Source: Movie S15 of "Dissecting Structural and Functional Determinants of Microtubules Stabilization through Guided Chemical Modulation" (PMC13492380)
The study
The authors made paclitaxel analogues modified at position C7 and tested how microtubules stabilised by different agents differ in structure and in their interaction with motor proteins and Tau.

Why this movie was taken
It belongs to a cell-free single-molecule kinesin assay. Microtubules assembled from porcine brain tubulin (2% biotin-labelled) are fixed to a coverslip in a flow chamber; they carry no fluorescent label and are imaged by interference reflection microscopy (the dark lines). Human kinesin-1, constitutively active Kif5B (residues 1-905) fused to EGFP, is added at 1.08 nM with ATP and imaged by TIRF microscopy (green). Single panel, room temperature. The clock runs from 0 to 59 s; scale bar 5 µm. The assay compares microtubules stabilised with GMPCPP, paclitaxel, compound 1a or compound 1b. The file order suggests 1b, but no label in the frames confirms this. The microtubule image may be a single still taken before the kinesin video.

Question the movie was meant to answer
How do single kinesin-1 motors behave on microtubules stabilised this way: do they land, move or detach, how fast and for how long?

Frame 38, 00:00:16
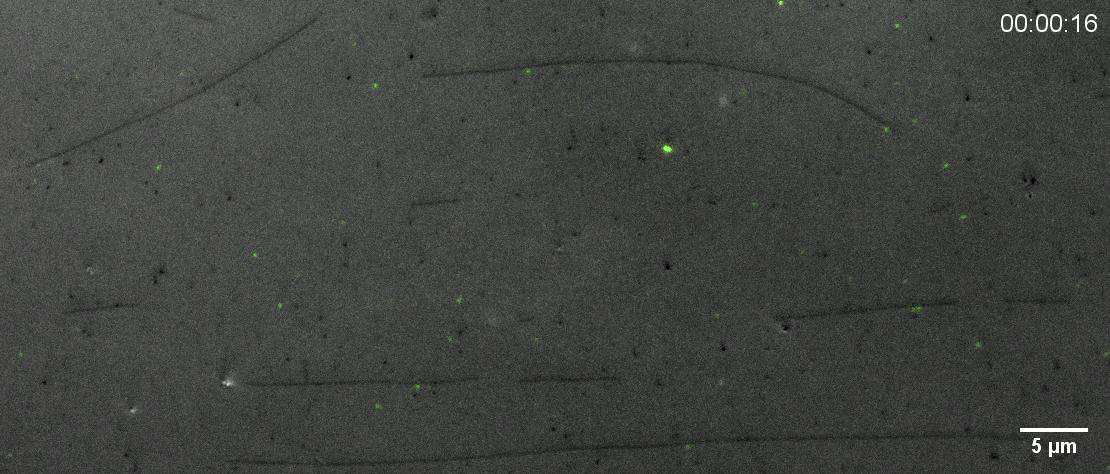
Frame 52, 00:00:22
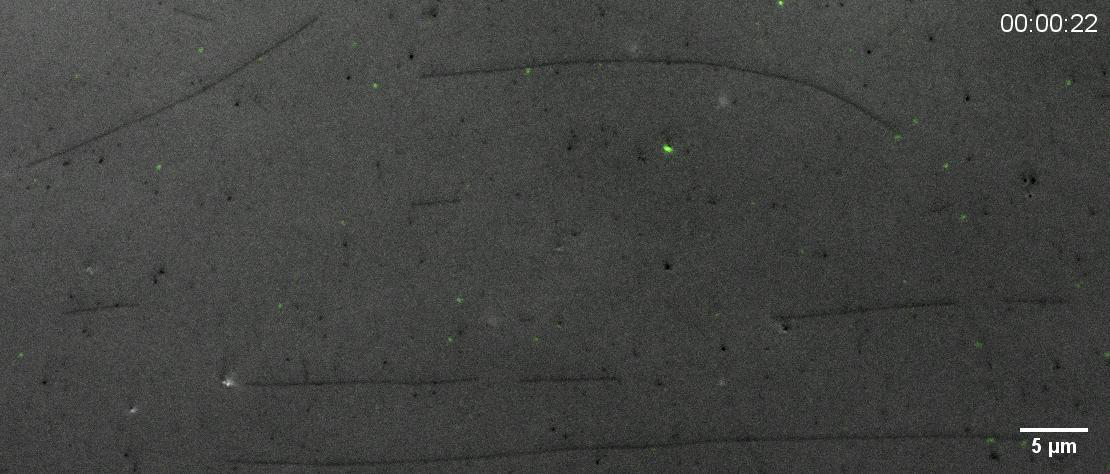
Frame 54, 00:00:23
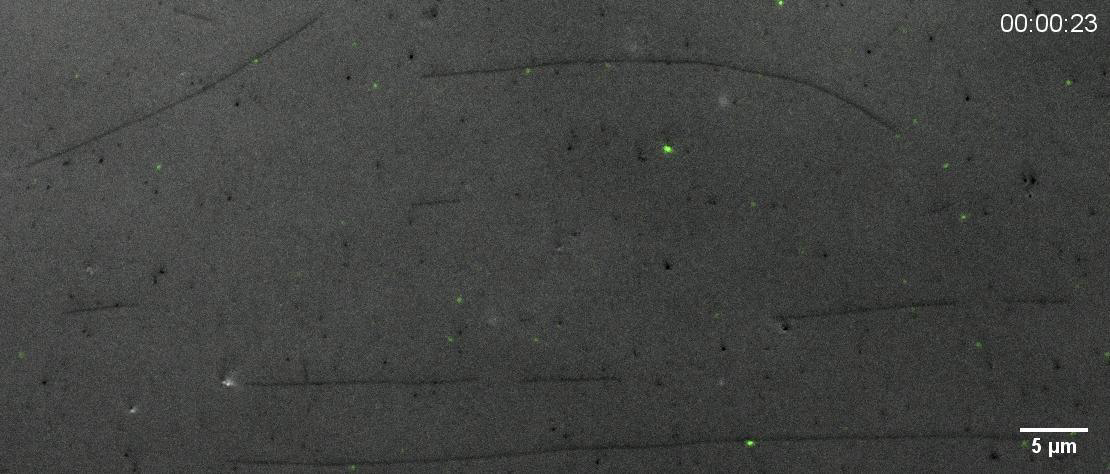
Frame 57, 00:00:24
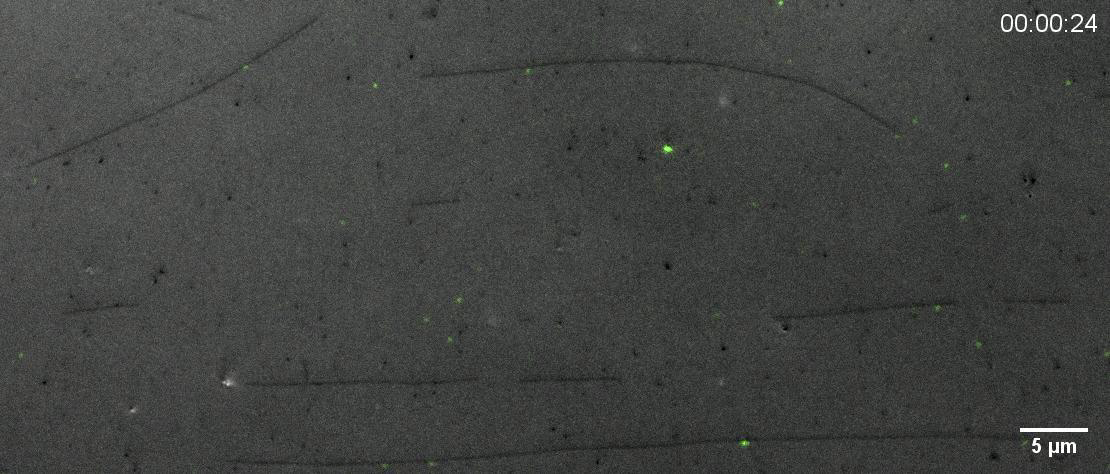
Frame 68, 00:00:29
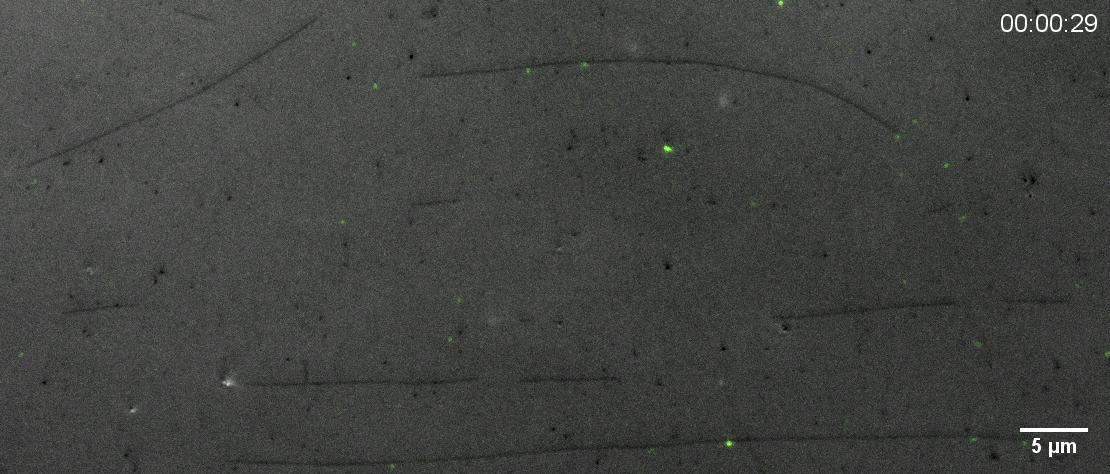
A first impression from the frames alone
Static motors change state soon after another motor meets them. Seen in three places: near the curved tip, a second motor emerges from the static motor's position at about 13 s and the remaining signal begins to creep from about 15 s; on the medium-length track, a motor static from the start is met at about 16-17 s and both signals are largely gone by 19 s; at the curved mid-track site a walker arrives at about 55 s and the combined signal drops by 56 s. Inference: a walker may knock a stalled motor loose or into action. On the medium-length track the two motors cannot be told apart while overlapping, so the apparent 'pass' could be an exchange in which the walker stopped and the static motor walked on. Three encounters are few, and bleaching or chance could explain them.

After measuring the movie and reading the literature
Stalled kinesins mostly ignore passing kinesins
Two stalled kinesin spots disappeared within about two seconds of meeting another motor, but in 11 of 15 resolved encounters across three movies the stalled spot did not change, and many others moved off or vanished with no visitor.

The deciding tests could not be done: one colour cannot show which motor leaves, and my comparison of visited and unvisited motors is an unblinded hand tally with small counts. In that tally, 11 of 15 resolved encounters left the stalled spot unchanged, 2 were followed by a clear change, and 2 are ambiguous.

The claim is that stalled kinesins change state soon after another motor meets them, in three places. I made kymographs along five microtubules in this movie and eight in two other kinesin movies.

Two of the three encounters are real. Near the curved tip, light at the static spot doubles at frame 30, a second spot separates at frames 32-33, and by frame 36 one spot is left. It sits where the newcomer stood and is as bright, so the original may have vanished while the newcomer stayed and later crept. That a stalled motor began to walk is not shown. On the medium track a walker reaches the static motor at about frame 39 and emerges at frame 43; both are gone at frame 44. This spot had dimmed three times before without a visitor, and faint flicker returns later.

The third case fails. The mid-track spot went dark unvisited at frame 98 and was already dim in frames 121-123. After the walker left it was at the same dim level.

Elsewhere, changes without visitors are common. The brightest motor here restarted after about 23 s with none near, and four long pauses in si_009 ended without a counted visitor. In si_009, 9 of 10 encounters changed nothing; in si_008, 1 of 2. From the unvisited rate I expect about 0.75-1.1 changes in 15 encounters, so two are unremarkable. Four, if both ambiguous cases count, would be an excess (probability about 0.01-0.02, before allowing for selection), and my unvisited rate may be too high because it includes blinks. A weak effect therefore remains possible.

I infer that spontaneous restart, detachment, blinking and bleaching explain most of it. A pass cannot be told from an exchange, and some static spots may be stuck to the glass, since similar ones lie off the tracks.

The source paper's text does not report encounters in the passages I read; its numbers come from straight lines on kymographs. No figure file was available, so its kymographs are unseen. The nearest paper opened, Rank and Frey, models detachment when two kinesins meet and cites obstacle experiments in which the arriving motor, not the obstacle, leaves.

Verdict: two events seen; the general pattern and its cause not supported.

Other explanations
Encounter-driven release or detachment of the stalled motor (about 12%). For: two losses within about 2 s of contact (tip, medium), and the si_009 D s=860 spot losing light at frame 132 as a mover left. Against: 11 of 15 encounters unchanged; one colour only; case 3 fails. Mechanism untested.

Exchange, in which the walker stops and the static walks on (about 11%): cannot be excluded for any single crossing, including those counted as unchanged, because the two spots merge. Against it as a rule: si_009 A s=217 keeps its position and similar dim level through two visits.

Display or compression artefact (about 5%) for the main events: two separate spots are seen in frames 32-33 and 33-36. But block compression makes fixed halos about 16 px away and flicker of dim spots, so small intensity changes are unreliable. Static spots may also be stuck to the glass: similar ones occur off the microtubules.

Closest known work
Nearest: PMC6139881 (Rank & Frey 2018; opened, passages read). Same: kinesin-1 motors meeting on a microtubule, motor-induced detachment and spontaneous pausing. It says 'kick off' of the front motor gives identical model results to 'bounce off' of the rear one, and cites Telley et al. as evidence that the arriving motor, not the obstacle, detaches. Differs: a model of crowded tracks with pauses of about 0.12 s, not stalls of tens of seconds. Left as new: only the untested possibility that a long-stalled motor is the one released.
PMC7305210 (TRAK1; opened, passages read). Same: KIF5B meeting static rigor-kinesin obstacles, where run length and interaction time fall. Differs: engineered obstacles; obstacle fate was not reported in the passages read.
PMC5347089 (annealed defects; opened, passages read). Same: single kinesin-1 pausing, 7 of 61 motors. Differs: no motor-motor encounters in the passages read.
PMC6904222 (multi-kinesin gliding; not opened, abstract only): coupling between kinesins on one cargo, not free motors meeting.

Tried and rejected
Automatic linking and static-segment detection broke some dim statics at blinks (for example si_008 mid s=351), so the tally was made by hand from the kymographs plus that list. It is not blinded. Left out because no separate visitor or contact was resolved: main tip frames 1-4, main medium frames 22-25, main bottom s=504 (closest approach 15 px), si_009 B s=131 brightening in frames 101-118, si_009 D s=718 (a static spot first appears as a bright mover passes at about frame 70), and si_009 E s=297 (movers seen only downstream). In my first draft the s=504 approach was counted as an encounter and si_009 was given as 8 of 9; both are corrected here. Three of five opened movies were the wrong assay because labels are shifted. Searches for Telley 2009 and for end 'bump-off' found no open copy.

